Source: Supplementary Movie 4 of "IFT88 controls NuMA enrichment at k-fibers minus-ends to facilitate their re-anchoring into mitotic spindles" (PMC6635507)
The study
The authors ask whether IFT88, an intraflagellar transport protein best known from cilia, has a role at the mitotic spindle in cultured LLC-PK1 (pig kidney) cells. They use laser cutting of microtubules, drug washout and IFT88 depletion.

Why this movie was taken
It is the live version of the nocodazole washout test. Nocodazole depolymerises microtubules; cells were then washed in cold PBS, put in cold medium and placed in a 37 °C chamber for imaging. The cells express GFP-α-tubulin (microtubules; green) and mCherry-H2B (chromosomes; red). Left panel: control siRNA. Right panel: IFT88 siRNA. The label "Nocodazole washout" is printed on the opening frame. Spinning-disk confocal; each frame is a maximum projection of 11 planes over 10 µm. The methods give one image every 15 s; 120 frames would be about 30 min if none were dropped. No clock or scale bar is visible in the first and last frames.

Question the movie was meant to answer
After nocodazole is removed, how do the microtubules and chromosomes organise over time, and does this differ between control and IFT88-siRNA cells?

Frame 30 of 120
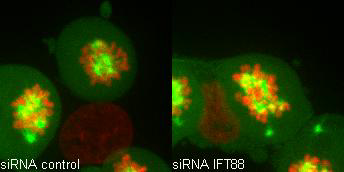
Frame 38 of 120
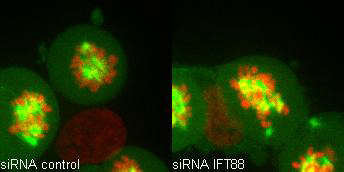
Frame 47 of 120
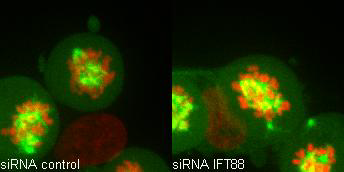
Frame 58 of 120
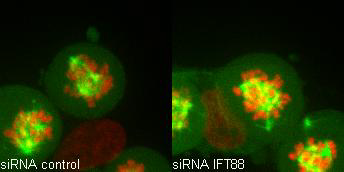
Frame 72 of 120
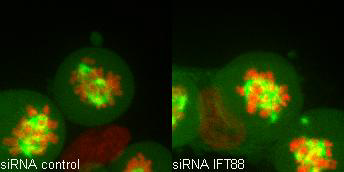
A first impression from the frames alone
Control cell builds its second pole from a late-appearing distant focus. Seen: fine fibres project outward from the mass at about frames 41-48. A small tubulin spot appears beyond that side at about frame 58, gains fibres by frames 62-65, and a broad cluster replaces it against the mass by frames 69-75. Inference: fibres from the chromatin array may have caught a late centrosome, which then organised the pole. This matters for the comparison, because a control cell also integrates an outlying focus late, only a few minutes before the central IFT88-siRNA cell at the stated rate.

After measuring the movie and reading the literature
"Late second pole" is mostly a depth artefact
In one cell recovering from a microtubule drug, a spindle pole seems to be built late from a distant dot, but that cell's chromosome signal jumps at the same moment, so part of the cell most likely moved back into the imaged depth.

The test that would settle this, the raw z-stack with a centrosome marker, is not available; depth is inferred from histone signal in one cell (1 of 1 lower control cell, one movie).

After nocodazole is washed out, microtubules grow from centrosomes and around chromosomes, and these arrays merge into two poles. The first reader proposed that the lower control cell built its second pole late, from a distant focus caught by chromatin-grown fibres.

Part of the description holds. Faint fibres lie above the mass at frames 40-50, and a compact spot stands out at frame 58, 11 SD above the cell's cytoplasm. It cannot be followed as one object: there is no clear counterpart just before, and afterwards the tracker lands on shifting patches and slides into the mass. The outlying focus of the central IFT88-siRNA cell is two to three times stronger and visible from early frames to about 82 (shown in 11), so the two are not equivalent.

The decisive measurement is the chromosome channel. In this cell H2B falls by about 30% from frame 30 to 66, then jumps by 44% in three frames (67-70), together with tubulin. Two chromosomes emerge outside the mass in those frames. Of three mitotic cells measured with tracked masks, only this one steps; the other two never change by more than about 12% in three frames after frame 15. Histone is not lost and regained in minutes, so the likely reading is that part of the cell left the 10 µm projected slab and came back, by movement or perhaps refocusing. The cluster became visible at 68-70; that is not evidence that it was built then.

Earlier frames fit. A focus on the same side is present from frames 3-5 and merges by about 24; a bright upper array is then seen until about 45 and fades. That the returning cluster is the same array is untested.

Against this reading: the tubulin gain is local to the upper cluster while the H2B gain is spread, so some true focusing is likely; and the lower cell's H2B declines again after frame 90 for reasons I could not separate.

The paper does not discuss the event. Fig 3c crops the lower cell and jumps from 2 to 30 min. Coalescence of chromosome-grown bundles with astral microtubules is established in fly cells (reviewed in PMC9323100), so even the favourable reading would be ordinary. What remains is a caution: pole timing in this one control cell should not be compared with the IFT88-siRNA cell from this projection.

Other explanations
1. Late centrosome caught by chromatin fibres, then organising the pole (first reader), about 8%. For: a spot above noise at frame 58, fibre patches nearby to 64. Against: no continuous track, weak signal, and the following cluster comes with an H2B step.
2. Real rapid focusing at frames 67-70 with little depth change, about 12%. For: local tubulin gain. Against: H2B +44% and two chromosomes appearing.
3. Compression or display artefact, about 5%: blocky noise surrounds chromosomes, but the step holds at two thresholds and persists for 20 frames.
Not exclusive of the depth reading: (a) early centrosome already merged, about 40%: a focus on the same upper side from frames 3-5 joins the mass by about 18-24; identity unknown. (b) Stage refocus instead of cell movement as the cause, about 25%: the upper cell shows no step at the looser threshold, but its cells may lie differently in depth; at the stricter threshold it has a small -8.8% change starting at frame 70.

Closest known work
Nearest opened: PMC9323100 (passages). It summarises work in Drosophila S2 cells where k-fibre bundles grown at chromosomes interact with astral microtubules and coalesce into a bipolar spindle. Same as the proposed biology; differs in species and drug. What would be left as new is only the delay in one pig cell, which is not shown.
PMC6635507 (source, opened): same movie and the general idea of k-fibres rejoining the spindle; no single-cell pole assembly, no depth caveat.
PMC5706958 (passages): NuMA and dynactin at minus ends after nocodazole washout, fixed PtK2 and RPE1; no late distant focus.
PMC317275 (search abstract; the keyword read in a check returned no match): fly spermatocytes with centrosomes held away from the nucleus.

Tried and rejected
Whole-field splice, flash or bleaching step at frames 66-72: not seen. Following the spot in both directions: no continuous object. My first H2B measure used fixed boxes and made the upper cell seem to lose about a third of its H2B, which would have weakened the argument. With a mask that follows each cell, the upper cell holds 123-134 thousand units from frame 20 to 90, so most of that loss was cropping by the box; it then drops to 97 by frame 120. Left-edge green is a small strip and only a weak check on cytoplasm. Intensities come from 8-bit compressed, display-scaled video, and the lower cell's mask touches the label limit (y158) in late frames, so percentages are approximate.

